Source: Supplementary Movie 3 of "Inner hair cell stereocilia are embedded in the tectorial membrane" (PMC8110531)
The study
The authors use reflected light and fluorescence confocal microscopy on freshly excised guinea pig temporal bones, in which the cochlea can still be stimulated with sound, to examine how hair cell stereocilia and the overlying tectorial membrane relate to each other.

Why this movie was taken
Other motion measurements covered 150-500 Hz; this one uses a 1 kHz tone at 103 dB SPL, about five times the best frequency (about 200 Hz) of this apical region. The sample is labelled with dextran-conjugated zFluor, a far-red dye. One square field shows an inner hair cell stereocilia bundle and the nearby tectorial membrane region. According to the paper, a still from this movie also includes Hensen's stripe and a small granular structure between it and the bundle. Colours appear to be a black-red-yellow-white intensity map; no key is given. The high-speed method gives 12 images at equally spaced phases of the sound cycle; the original movie was looped several times, so playback is not real time. No clock or scale bar is visible.

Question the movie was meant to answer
How do the stereocilia bundle and the tectorial membrane move, and how are they positioned relative to each other, during a tone well above the best frequency?

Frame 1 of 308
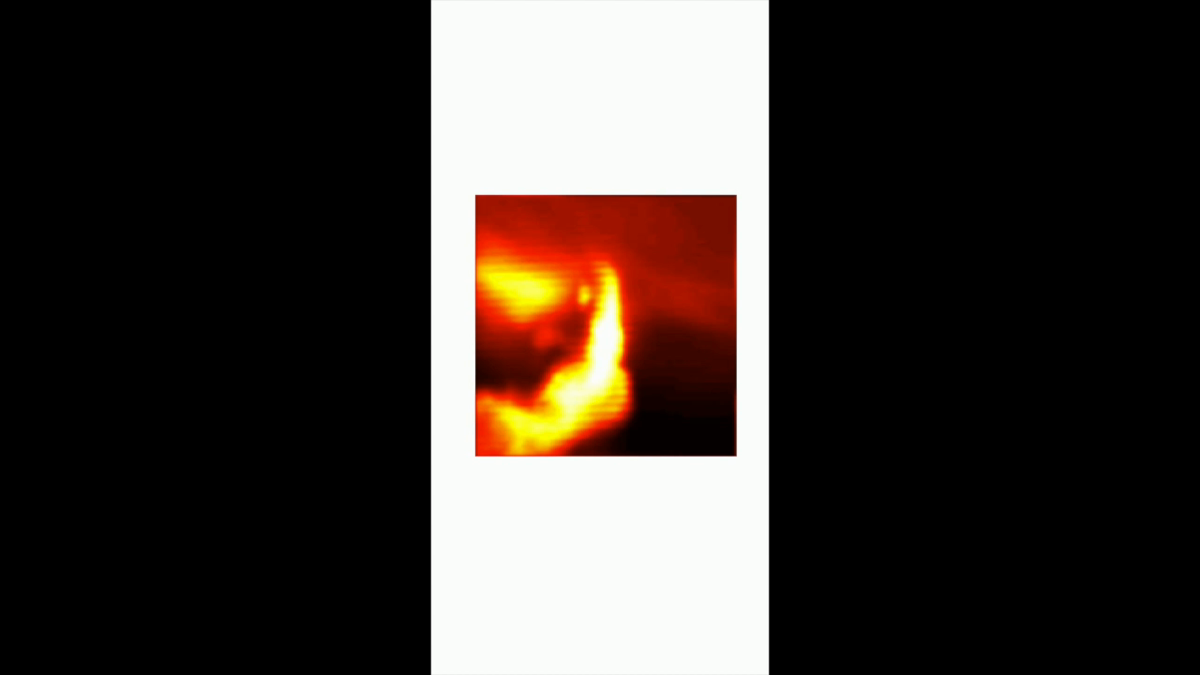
An inner hair cell, the cochlea's main sensory receptor, carries a bundle of stereocilia that turns sound-driven motion into a neural signal. Deflecting the bundle toward its tallest row tensions the tip links and opens transduction channels, depolarising the cell and increasing glutamate release onto auditory nerve fibres. The collagen-rich tectorial membrane lies above. Inner hair cell bundles have classically been thought to stand free and be moved by fluid, unlike outer hair cell bundles, whose tallest stereocilia attach to the membrane. The 1 kHz tone, far above this apical region's best frequency of about 200 Hz, tests how bundle and membrane move when the travelling wave should already be weakening here.

In this phase of the cycle the bundle stands nearly upright, labelled strongly by dextran-zFluor along its shaft and continuous with a bright base, probably the cell's apical surface. Its upper part reaches the weaker, diffuse signal of the tectorial membrane, with no clear dark gap at the tip, though blur could hide a narrow one. Hensen's stripe is probably the bright wedge beside the upper bundle, with the small granular structure between them. Darker areas flanking the lower bundle are probably subtectorial space. One phase cannot show movement or prove attachment.

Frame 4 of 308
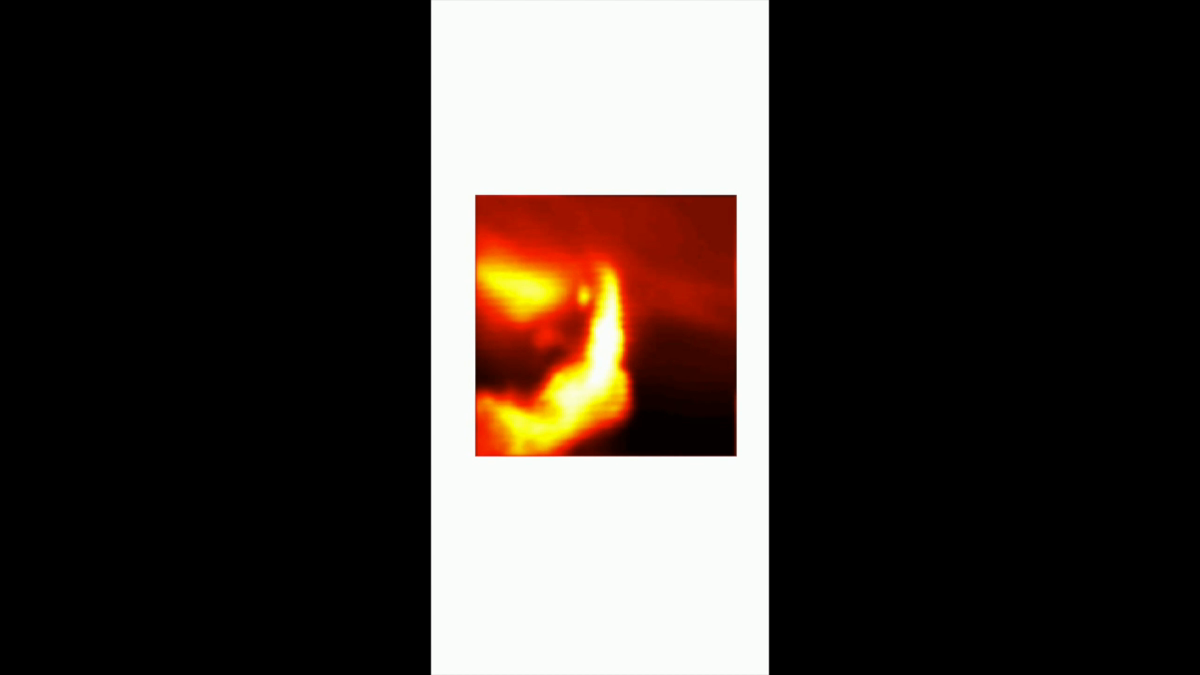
The inner hair cell bundle and tectorial membrane are passing through a turning point of their swing. Bundle, cell surface, Hensen's stripe and granular structure lie displaced together toward the hair cell body, reach the extreme around frames 2-3, and by frame 4 are almost back where they were in frame 1. The near-identical arrangement is therefore a moment of low velocity within the cycle and does not mean that the hair cell is unstimulated. The stereocilia show no obvious pivoting at the base or bending along the shaft. The fine serrations along the bundle's edge soften slightly, but their even spacing on several structures means they should not be read as stereocilia splaying.

At 1 kHz the travelling wave would be expected to peak closer to the cochlear base and to reach this apical site weakened, so small motion would be no surprise. Small does not mean ineffective, because stereocilia deflections of nanometres to tens of nanometres can gate transduction channels. These frames cover only a small part of the cycle, so they cannot separate attachment from weak drive.

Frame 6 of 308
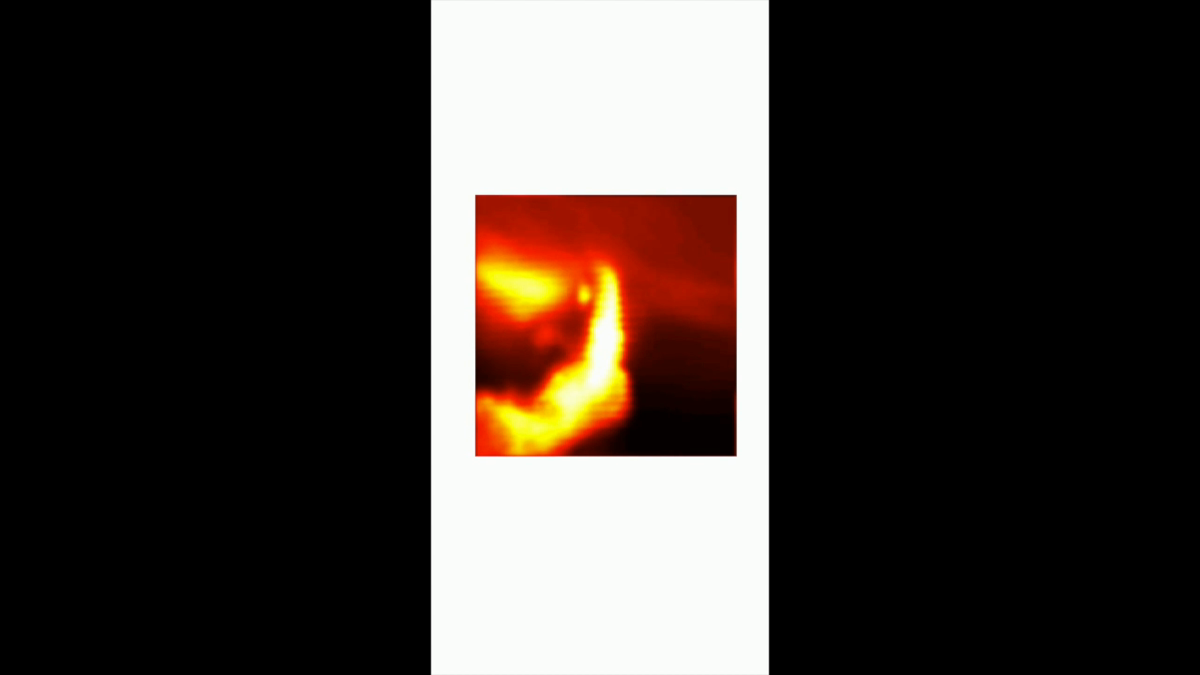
The stereocilia bundle and the tectorial membrane are now moving together toward the membrane side. Between frames 4 and 6 the bundle, the bright cell surface at its base, Hensen's stripe and the granular structure all shift the same way, by roughly 1% of the bundle's visible length and mostly along its long axis. The bundle keeps its lean, and its tip stays beside the granular structure and Hensen's stripe. The upper shaft looks slightly brighter, probably partly because the brighter lower shaft is moving up and partly through a small change in focus. Successive phases of a 1 ms cycle lie well under a millisecond apart, too fast for the bundle to take up appreciable dye.

Such shared motion fits a mechanical link between bundle and membrane, but does not require one. In a water-like fluid at 1 kHz, viscous drag acts over roughly 10–20 µm, probably farther than the narrow space around the bundle tip, so fluid could also make free-standing stereocilia follow the membrane. The common direction alone does not tell the two apart.

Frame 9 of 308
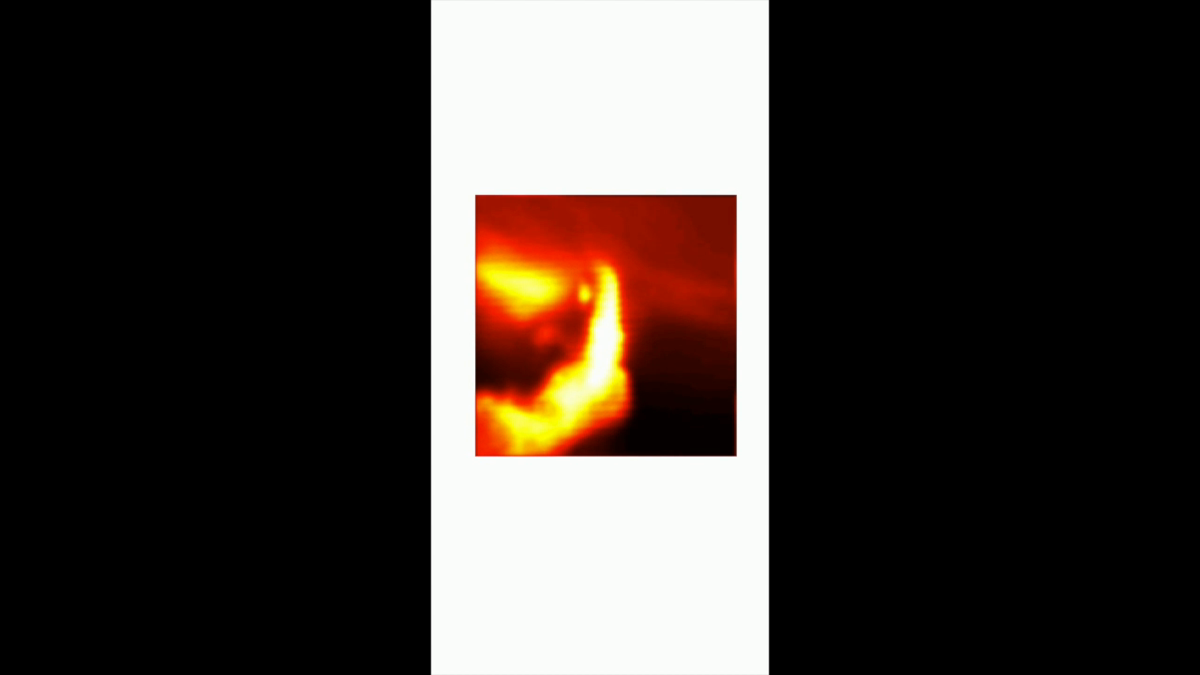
The inner hair cell and tectorial membrane have swung to the opposite extreme of their motion. By about frame 8 the bundle, cell surface, Hensen's stripe and granular structure have all shifted toward the membrane side, and at frame 9 they are just turning back. From one extreme to the other the bundle travels about 2% of its visible length, mostly along its long axis and slightly sideways. If the bundle is 5–7 µm tall, a guess since there is no scale, that is roughly a tenth of a micrometre.

The structures move nearly in step, with no clear phase lag between membrane and cell surface. Hensen's stripe seems to travel somewhat farther than the bundle and to draw very slightly closer to it at this extreme, a possible sign of small relative motion. Out-of-plane movement or saturation could produce the same difference. Any tilt of the bundle is below about one degree. Moving together is what a tight bundle–membrane link predicts, but viscous coupling in a narrow space predicts it too.

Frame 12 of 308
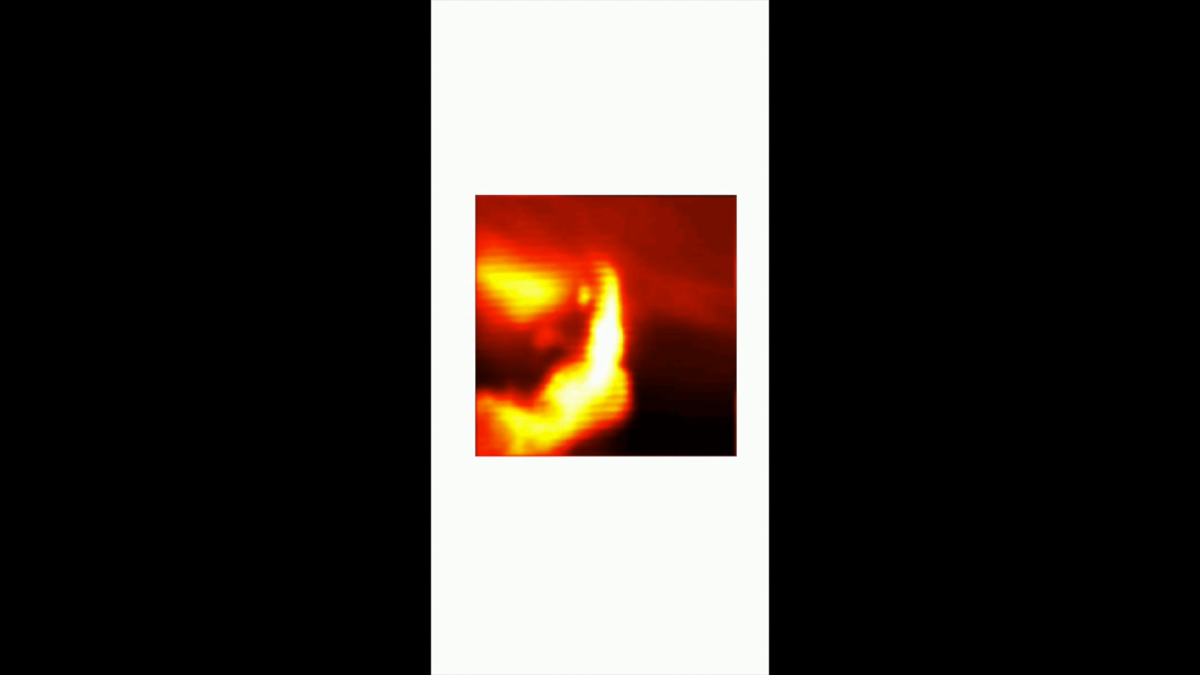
The inner hair cell bundle and tectorial membrane have come back from the membrane-side extreme and now stand where they did in frame 1, completing one cycle of shared motion. Bundle, cell surface, Hensen's stripe and granular structure all return together. The sequence repeats after 11 frames with a larger step between frames 11 and 12, so one of the 12 recorded phases was probably left out of the exported loop.

The fine serrations sharpen again on the bundle, its base and Hensen's stripe together. Their regular, similar spacing on separate structures fits line-by-line reconstruction better than individual stereocilia separating, though the tissue's motion during scanning may contribute.

The swing is small for so loud a sound, although the movie offers no best-frequency tone for comparison. Lost outer hair cell amplification is probably not the main reason, since that boost is usually greatest near best frequency. A travelling wave that has faded before this site is likelier. In living guinea pigs, however, the apical fifth showed conventional travelling-wave timing only at the higher of the levels tested (PMC11995722), so this explanation should be held loosely.

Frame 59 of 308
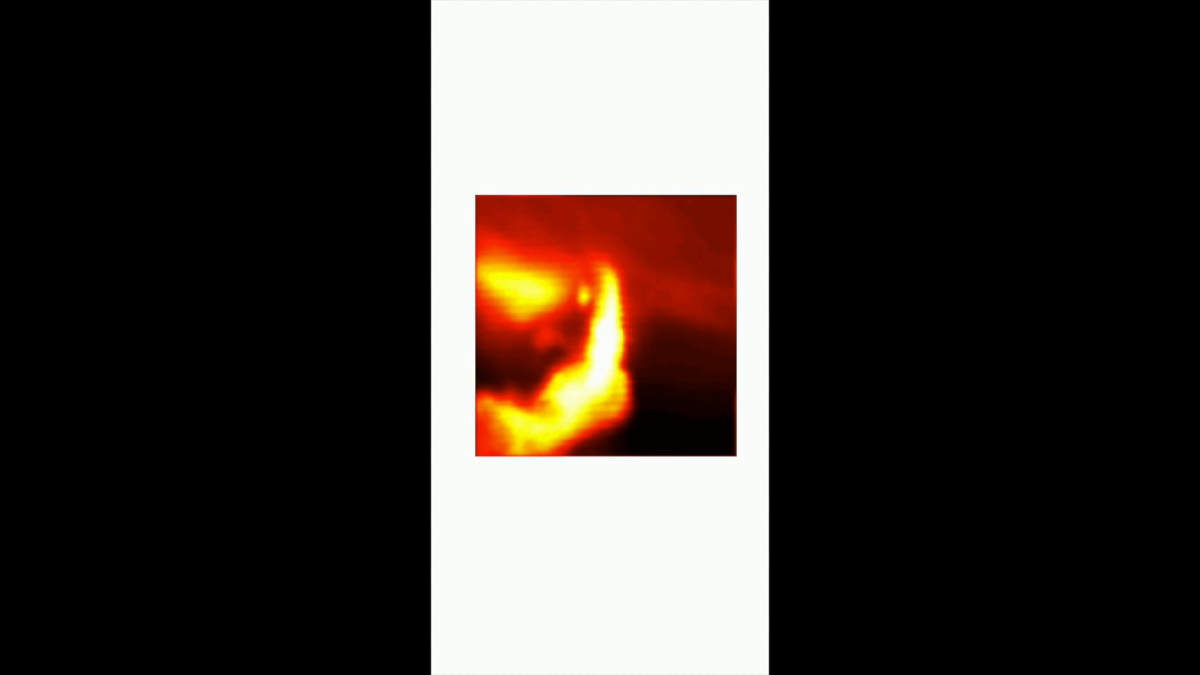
The inner hair cell bundle and tectorial membrane keep swinging together, a little over four replayed cycles since frame 12. Frame 59 catches them at the same phase as frame 4, just past the extreme toward the hair cell body, so it looks the same although the tissue has moved in between. At no sampled phase does a dark gap open at the stereocilia tips: signal rises smoothly from the membrane into the tip, beside the granular structure and Hensen's stripe. Tips that stay against the membrane's signal while the tissue moves fit embedding or close contact, but blur means this does not demonstrate attachment.

The fine serrations wax and wane at the same phases in each cycle. Their recurrence cannot separate sound-locked motion from a reconstruction artefact, since looping would repeat either.

Because the movie replays one recorded cycle, this sameness is not independent evidence of steadiness. It cannot show that the stereocilia withstood prolonged 103 dB sound, which can damage bundles, or that their dye label stayed stable.

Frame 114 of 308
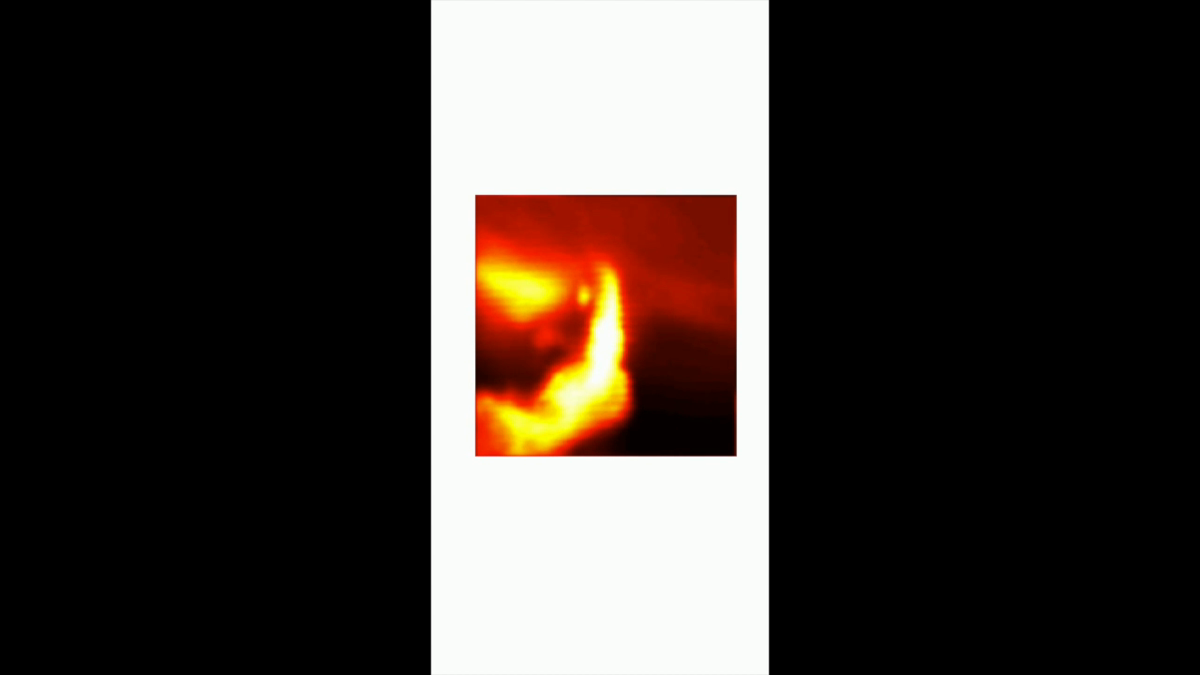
The inner hair cell bundle and tectorial membrane complete five more identical cycles and are again caught at the same phase as at frame 59, with the same lean and the same place beside Hensen's stripe and the granular structure. Since the recording is looped, this adds no evidence that the tissue stayed stable through more sound.

The arrangement gives a positional clue. On the side away from Hensen's stripe, the tectorial membrane's diffuse signal extends below the level of the bundle tip, so a third to a half of the stereocilia's visible length has membrane-like signal beside it, while the lower shaft faces a much darker space. That darkness suggests dextran-zFluor is mostly retained on or in structures rather than evenly filling the fluid. The simplest reading is that the tips reach into the membrane's lower layer, although out-of-focus light could produce this overlap, and position alone does not show that force passes between them.

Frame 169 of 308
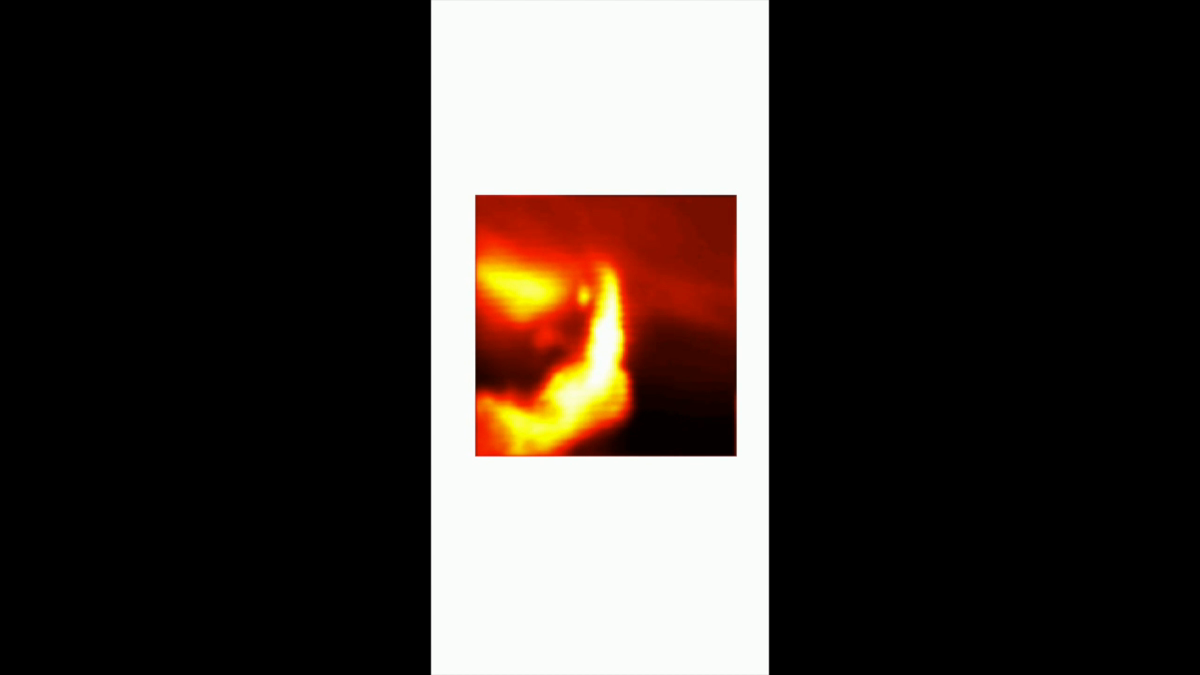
The inner hair cell bundle and tectorial membrane repeat the same small shared swing five more times, and this frame again falls at the same phase, so the stereocilia's lean, length and distance from Hensen's stripe match the previous one. The match says nothing against motion: within each cycle the bundle still travels about 2% of its visible length toward the membrane side and back.

The position of the stereocilia remains more informative than the size of their movement. The membrane's diffuse signal fades gradually along the bundle, so the lower limit of the overlap is not sharp. If this overlap is real, the membrane could load the upper stereocilia directly as well as through fluid. Moving in step with the membrane is expected from either route, so the movie cannot tell embedding with force transfer from close apposition, or from bright out-of-focus membrane lying over a narrow gap.

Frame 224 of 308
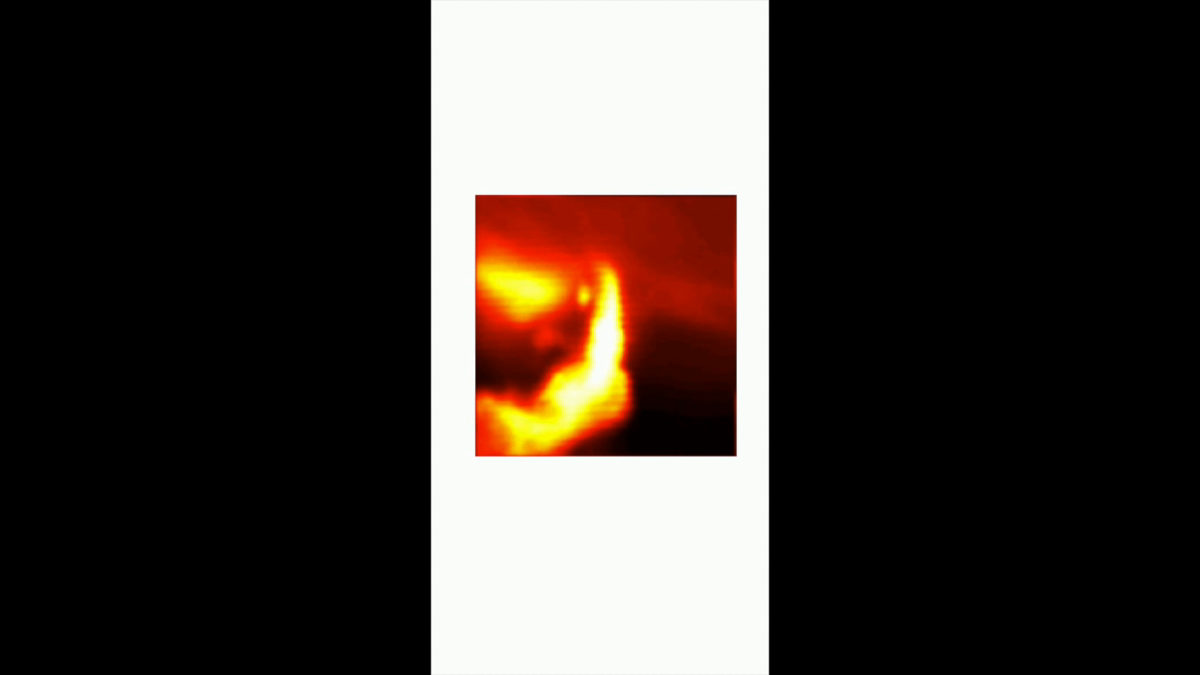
The inner hair cell bundle and tectorial membrane continue the same looped swing, and frame 224 again samples the phase seen at frame 169. Bundle, cell surface, Hensen's stripe and granular structure move toward the membrane side and back nearly in step, without an obvious pivot.

This common motion matters for the hair cell because stereocilia are deflected by movement relative to their own cell surface; motion shared by all structures does not itself open channels. The effective stimulus is therefore only the small remainder. Hensen's stripe appears to swing slightly farther than the bundle and its base, and its distance from the bundle seems to change by about 2% of the bundle's length. If real, a difference of that size could still deflect stereocilia enough to gate channels. Saturation, out-of-plane movement and the serrations that come and go on all these structures could also create it, so this remains a guess, and none of it shows whether the tips are attached.

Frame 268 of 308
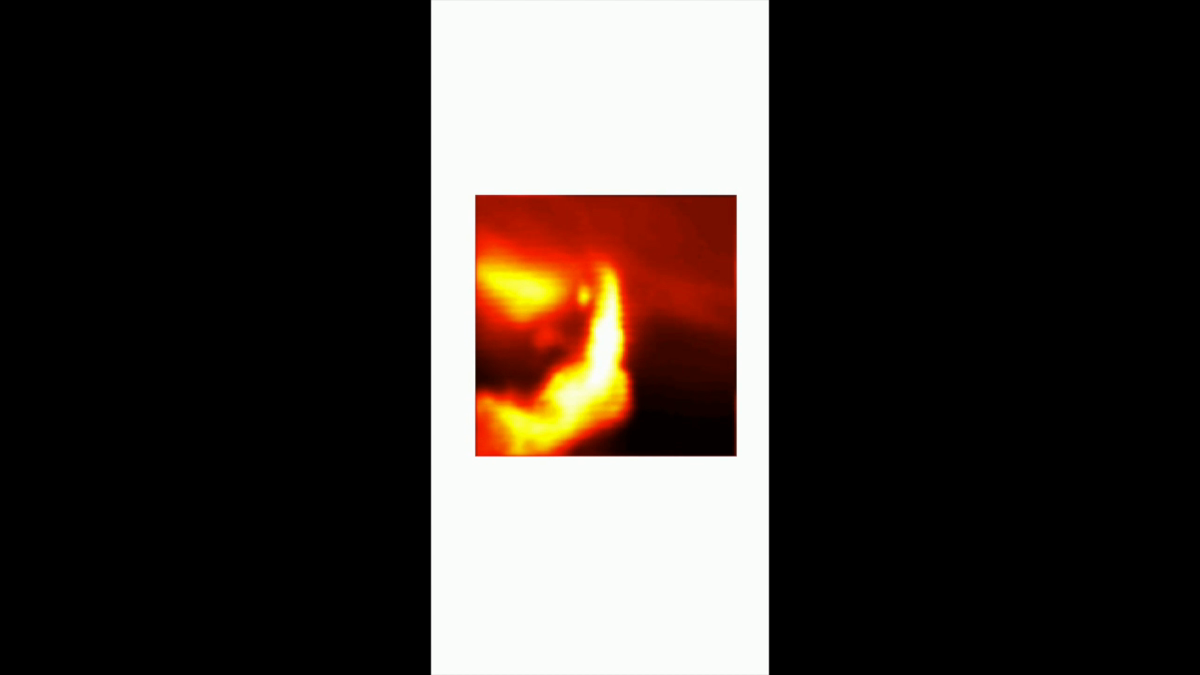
The inner hair cell bundle and tectorial membrane repeat four more cycles of the same shared motion, and frame 268 falls again at the phase just past the extreme toward the hair cell body. The serrations come and go at fixed phases, and the average position does not drift.

The granular structure offers one further clue. Each phase image is probably built from many sound cycles, so a particle drifting freely in the fluid should smear out or wander between phases. Instead it stays compact between the bundle and Hensen's stripe and swings along the bundle axis in step with them, as does a fainter body below it in the darker space. Both are therefore probably held by something, perhaps the tectorial membrane or fine material linked to it, though viscous fluid would also carry small particles along. No connection to the stereocilia can be traced, so this does not show that the membrane pulls on the bundle.

